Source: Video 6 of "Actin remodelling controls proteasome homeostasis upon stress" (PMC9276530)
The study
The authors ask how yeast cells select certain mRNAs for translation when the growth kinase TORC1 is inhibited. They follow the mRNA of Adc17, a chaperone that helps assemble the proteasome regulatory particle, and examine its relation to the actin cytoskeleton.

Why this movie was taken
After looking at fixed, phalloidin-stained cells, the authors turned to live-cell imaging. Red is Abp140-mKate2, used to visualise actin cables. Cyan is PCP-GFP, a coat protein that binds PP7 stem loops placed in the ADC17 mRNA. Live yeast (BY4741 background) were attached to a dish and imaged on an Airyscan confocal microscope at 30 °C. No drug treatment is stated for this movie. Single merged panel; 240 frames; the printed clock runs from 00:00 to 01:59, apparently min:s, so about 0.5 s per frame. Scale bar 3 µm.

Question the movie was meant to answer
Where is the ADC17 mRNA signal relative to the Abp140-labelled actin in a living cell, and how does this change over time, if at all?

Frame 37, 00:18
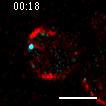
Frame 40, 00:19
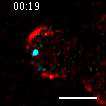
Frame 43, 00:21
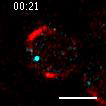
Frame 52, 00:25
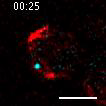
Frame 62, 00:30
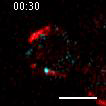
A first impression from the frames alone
The mRNP roams when Abp140 is absent and settles when Abp140 overlaps it. Frames: the focus hops over 2 µm with almost no Abp140 on it (00:18-00:28), meets a strand (00:30), gains overlap (from 00:32), then stays within about 0.6 µm for about 41 s. My track gave a one-second mean squared displacement about ten times larger while roaming than while held. Established: diffusion and capture at cortical actin has been proposed for another yeast mRNA, LAS17. Inference: ADC17 mRNA may find its actin site by diffusion and capture rather than delivery. This is one mRNP with one clear transition, so the pattern is suggestive only.

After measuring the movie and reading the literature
One mRNA particle moves, then parks on actin
In one yeast cell an mRNA particle travels about 2.4 µm near the cell edge in 15 s and then stays beside an actin-rich stretch for about 40 s, but particles in the sister movie show no overall link between actin overlap and stillness, so how the mRNA finds actin remains open.

First, the tests that came out against the claim. In Video 5, the only other movie with the same markers, mobility is unrelated to local Abp140 (30 independent windows, 7 track pieces, rho +0.11, p=0.58). In the main movie the relation is borderline with independent windows (n=22, p=0.067) and not significant without the claimed transition (n=18, p=0.26), and some displaced discs correlate as well as the true position. The decisive tests, many mRNPs in raw channels, 3D tracking, mobility after latrunculin and a control mRNA, cannot be run on these files. 

What is seen is one clear event in one mRNP. The focus leaves the upper-left cortex at about 18 s, travels 2.44 µm in 14.5 s, and then stays within 0.64 x 0.45 µm beside a lower Abp140 segment for about 41 s. One-second mean squared displacement falls from 0.101 to 0.008-0.010 µm² while neighbouring red doubles from 26 to 53-58 (frames). A weaker move-and-stop follows at frames 153-182. Yet the same focus is also slow with little neighbouring red at frames 137-153 and 182-203. 

Video 5 points both ways. One focus runs 1.07 µm in 4 s along a bright cable. Another is faster off actin and slower later, in the claimed direction, but not significantly (n=13, p=0.32). 

The mechanism is untested. The roaming path runs 0.3-0.5 µm inside a visible Abp140 arc, so actin is close by and not absent. Net travel in the chosen window looks directed (p=0.007 and 0.03), but not after correction for searching the whole track (p=0.26). Diffusion is therefore compatible, and so are weakly biased movement and unseen axial motion, since the focus leaves the plane at frames 48-49 and 60. Red at the saturated core is distorted by compression. 

The source paper shows association with cables, leaves direction and mechanism open, and plots no mobility in Figs 5, 6, 7 or Extended Data Fig. 3. Fig. 6b shows that Lat-B removes cable-bound mRNA and leaves about half unbound, but in fixed cells. A reviewer had already called these movies 'stop-and-start'. 

The 2012 LAS17 study describes the same kind of behaviour and proposes diffusion and capture. What is left as new is one ADC17 mRNP with Abp140 in the same field. I score it low.

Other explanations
(1) Random diffusion then capture, the first reader's reading (about 35%). For: no directional persistence at lags of 1-1.5 s; a scan-corrected random-direction test over the whole track gives p=0.26, so directed movement is not needed; LAS17 precedent. Against: no rule in Video 5; MSD grows 17-fold from 0.5 to 5 s where 10-fold is expected, and step autocovariance at 2 s is +0.017 against a one-step 0.042. 
(2) Biased or motor-driven movement, or movement with shifting cables (about 20%). For: window-specific p=0.007 and 0.03 for net displacement, 0.17 µm/s here and 0.27 µm/s on a Video 5 cable. Against: these windows were chosen after the fact and do not survive scan correction; no filament lies under the main-movie path. 
(3) Chance overlap or another cause of the hold, such as the cell rim, organelles or translation state (about 35%). For: some displaced discs correlate as well; foci in the Abp1 movies are slow at both low and high Abp1, cables unlabelled. Against: timing of the clear event. 
(4) Unseen z motion making a false hold or false roam (about 10%). For: focus lost at frames 48-49 and 60. Against: focus mostly at full brightness in the hold up to frame 127. 
Compression artefact: distorts core red only, cannot create the track.

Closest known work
Nearest: PMC3281097 (opened). LAS17 mRNPs show 'cortical anchoring interspersed with rapid, erratic movement'; one moves over 2 µm along the cortex between long residencies, confined 20-55 s, diffusive 55-70 s, recaptured 100-120 s, 'suggesting the possibility of a diffusion and capture mechanism'. BBC1 mRNA adds 3D tracking, a control mRNA, Lat-B and myo3 deletion, and warns that up to 1.5 µm of z motion can be miscalled stationary in 2D; earlier ARG3 data with actin-dependent directed runs are cited. Same: yeast, cortical travel, long hold, hypothesis. Left as new: ADC17 mRNA, with a simultaneous Abp140 label, in one mRNP. 
PMC9276530 (source, opened): ADC17 location on cables and patches, no mobility analysis. 
PMC5125753 (not opened; abstract): bicoid mRNA, random active transport and anchoring. 
PMC4764586 (not opened; abstract): mRNA diffusion depends on ribosome load.

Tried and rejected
Duplicate frames: none. Core red as main readout: rejected for compression distortion. Directed movement: suggested by a chosen window (p=0.007, 0.03), rejected as established after scan correction (p=0.26). 'Moves only off actin': 1 Video 5 focus runs on a cable. 'Holds only on actin': 2 low-red holds in the main track. General link in Video 5: absent (n=30, p=0.58). Abp1 movies tracked: 1-s MSD 0.012-0.083 µm² in 10 track pieces, slow at both low and high Abp1 (0.019 at red 13, 0.017 at red 49), fast at high (0.083 at red 58). Ede1 movies: viewed only, 1-s sampling, no actin label.

